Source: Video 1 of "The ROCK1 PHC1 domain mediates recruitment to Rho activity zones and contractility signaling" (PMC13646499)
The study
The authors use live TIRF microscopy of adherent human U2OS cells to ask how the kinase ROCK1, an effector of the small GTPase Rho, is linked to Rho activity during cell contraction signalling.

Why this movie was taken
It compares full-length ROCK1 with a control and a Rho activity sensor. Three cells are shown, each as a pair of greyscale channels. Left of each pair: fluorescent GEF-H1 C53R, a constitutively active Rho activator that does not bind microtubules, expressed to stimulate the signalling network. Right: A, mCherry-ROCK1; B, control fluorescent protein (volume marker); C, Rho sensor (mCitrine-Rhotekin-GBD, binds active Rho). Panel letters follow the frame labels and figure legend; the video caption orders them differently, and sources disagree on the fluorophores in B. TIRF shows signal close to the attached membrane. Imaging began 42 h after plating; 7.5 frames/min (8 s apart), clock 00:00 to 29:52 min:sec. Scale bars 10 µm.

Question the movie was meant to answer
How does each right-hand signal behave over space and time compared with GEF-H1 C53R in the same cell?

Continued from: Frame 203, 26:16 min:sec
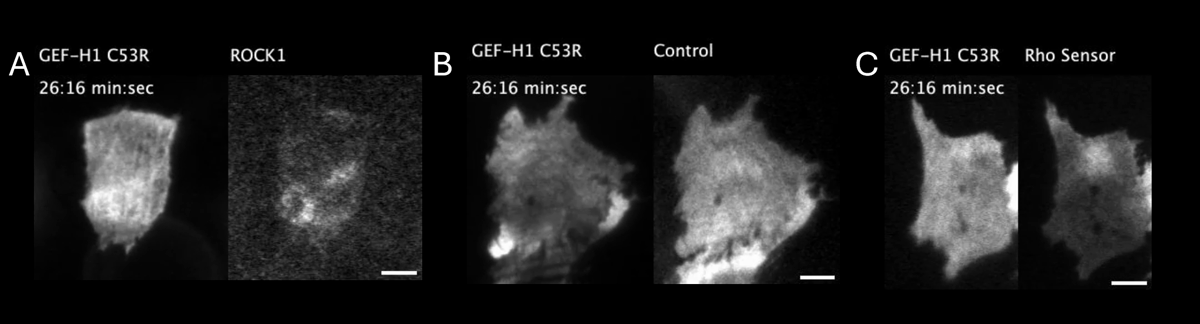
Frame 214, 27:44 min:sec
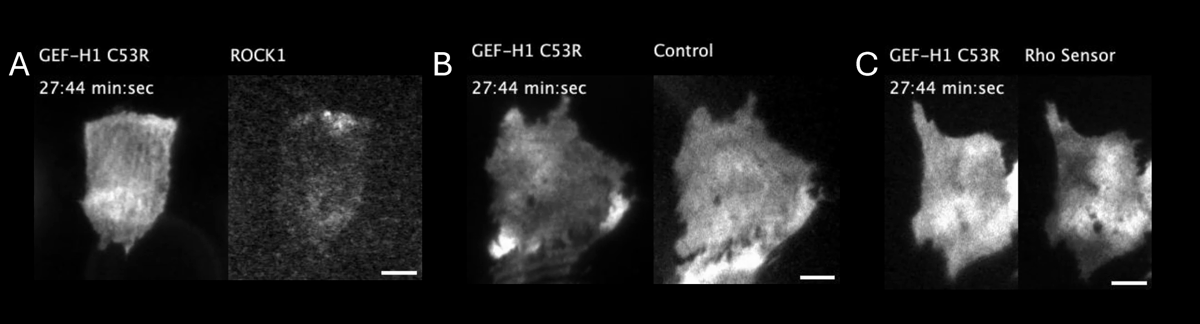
The seventh Rho pulse sweeps from its focus across most of the sensor cell. Active Rho fills the end nearest the long protrusion by 26:48, hesitates near the first small gap, then advances roughly 10 µm between 27:12 and 27:44, about 0.3 µm/s, and joins a smaller activation beside the neighbouring cell. GEF-H1 brightens along the same path, more shallowly, consistent with recruitment by Rho-GTP. By 27:44 the flank below the long protrusion has fallen silent, while cortex around the focus is still partly active. Firing order therefore does not strictly predict silencing order, and local inhibitory strength probably varies.

ROCK1 leaves the interior within 16 s, its small ring vanishing without spreading, then builds at the broad edge from 27:12. Only a faint haze remains in the narrow half, where GEF-H1 remains high.

In the control cell, GEF-H1 rises modestly on one flank and shifts inward while the control protein stays even.

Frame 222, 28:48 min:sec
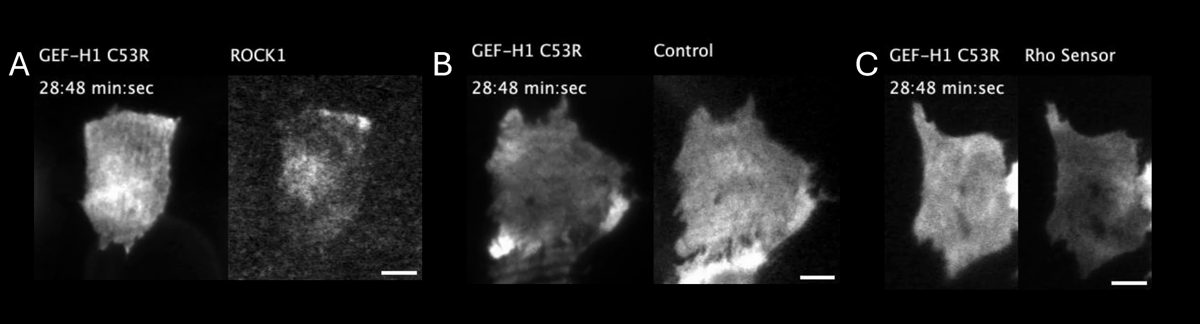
Inhibition now extinguishes the seventh Rho pulse, again while activation is still reaching its last cortex. In the sensor cell, Rho shuts off inward from the concave margin as the far-end margin, low at 27:44, fills with active Rho by 28:08. The end nearest the long protrusion then falls silent, leaving an arc that breaks into two patches by 28:40. By 28:48 only a faint strip beside the neighbouring cell remains. The early-firing side mostly silences first, as delayed local inhibition predicts. GEF-H1 concentrates toward the far end with the last activity, then evens out while staying plentiful.

ROCK1 strengthens at one broad-edge corner by 28:08-28:16, extends slightly inward, then retracts to a strip along the edge. By 28:40 it gathers mid-cell toward the opposite flank and brightens further, with GEF-H1 rising there. No continuous front links the two sites, so separate ignition is more likely than spread from the edge.

In the control cell, GEF-H1's interior patch fades while the control protein stays even.

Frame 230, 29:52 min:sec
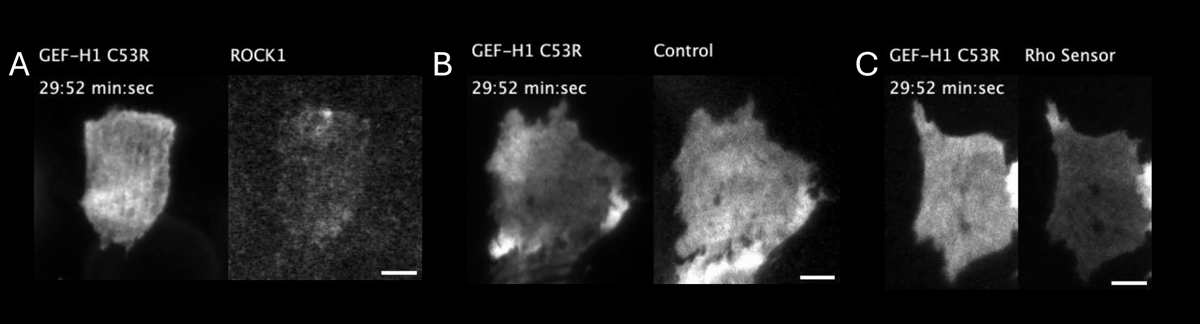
ROCK1 now completes a full membrane pulse in one place. From its flank patch it spreads roughly 5-7 µm across mid-cell between 28:48 and 29:20, and GEF-H1 brightens over the same area. The domain then hollows near the flank where it began, while its far side stays bright at 29:28. It breaks into fragments by 29:44 and is almost gone 8 s later, apart from a small focus near the broad edge. Expansion followed by hollowing is what delayed inhibition behind an activation front should produce. GEF-H1 again fades less completely and keeps its narrow-end band.

In the sensor cell, the last strip of active Rho disappears by about 29:12 and the base stays quiet despite plentiful GEF-H1. In the control cell, GEF-H1 climbs on one flank throughout this interval and is strongest at the end, while the control protein stays even.

Across the movie, ROCK1 rises and falls with local GEF-H1 (r about 0.7), as the Rho sensor does (r about 0.9) and the control protein hardly does (r about 0.1). This supports recruitment by active Rho, although the sensor and ROCK1 were never imaged in the same cell. Cell areas stay within about 5%, so no clear whole-cell contraction is evident.

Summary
Active Rho recruits GEF-H1, its own activator, through the GEF-H1 PH domain, while slower, myosin-linked inhibition of GEF-H1 silences the cortex until it recovers (earlier work, PMC7710677). The sensor cell behaves like such an excitable system. After its initial activity collapsed, it fired seven Rho pulses, peaking near 03:36, 09:04, 12:08, 15:20, 17:28, 21:52 and 27:36. Each site stayed active for about 40-65 s, and fronts advanced at about 0.2-0.4 µm/s. The fourth and fifth pulses, after rests of only two to three minutes, were weaker and covered less of the cell, as expected of partly recovered cortex. Cortex that fired first usually fell silent first, clearly in the fourth, sixth and seventh pulses but only weakly in the first two. GEF-H1 brightened with every pulse but stayed plentiful between them.

ROCK1, barely detectable at 00:00, repeatedly gathered at the membrane as patches, bands and edge streaks, then left within tens of seconds. One patch clearly travelled toward the narrow end (about 7 µm, 03:20-04:00), whereas the strongest mostly rose and fell in place (08:24-08:56). The control cell's GEF-H1 pulsed too. Whole-cell contraction was not evident, but the sensor cell separated from its neighbour at 12:08-12:16 and that margin then retreated by about 2 µm.

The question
The movie answers this clearly for timing and place, but only partly for mechanism. ROCK1 rises and falls with local GEF-H1 (r about 0.7), with any lag near the 8 s frame interval, then drops more sharply and completely (29:52). The Rho sensor shares GEF-H1's pulse pattern still more closely (r about 0.9), with stronger on-off contrast (22:32, 29:52). The control protein hardly follows GEF-H1's transient pulses (r about 0.1; 00:48-02:08, 29:52). It does share the slow brightening at the side margin, so that may reflect thickness or overlapping cells; at the lower corner GEF-H1 brightens but the control does not. Full-length ROCK1 also follows GEF-H1 in two other cells of the study. ROCK1 thus resembles the sensor, supporting recruitment by active Rho. The two were never imaged together, Rho was not perturbed, and each condition here is one cell, so direct binding is unproven.

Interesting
1. Rho ignites repeatedly in two zones of the sensor cell: midway along the concave margin (11:20, 14:16) and nearer the base of the long protrusion (08:00, 16:24, 26:16, and one of two sites at 20:56). Adhesion, tension or membrane curvature might lower the threshold there. I am fairly sure of the recurrence and unsure of the cause. Plating cells on concave and straight micropatterns, with adhesions labelled, would test it.

2. ROCK1 at the broad edge switches separately from the interior. It sometimes gathers there as the interior shuts off (04:32, 09:28, 21:52), but the two also coincide (12:00, 20:40), and over the whole movie they show no reliable alternation. Edge flares may instead precede interior ones by about a minute (28:08, then 29:12), but that tendency is weak and could be chance. I am fairly sure they are not one unit and unsure whether they communicate. Optogenetic Rho activation at one zone while imaging the other would test it.

3. GEF-H1 persists as a narrow-end band without strong ROCK1 (10:08, 24:24, 27:44). It may be cytosolic, actin-associated or locally inhibited. I am confident of the mismatch and unsure of the cause. Imaging ROCK1, GEF-H1 and a Rho sensor together, with photobleaching of the band and a volume marker, would separate these.

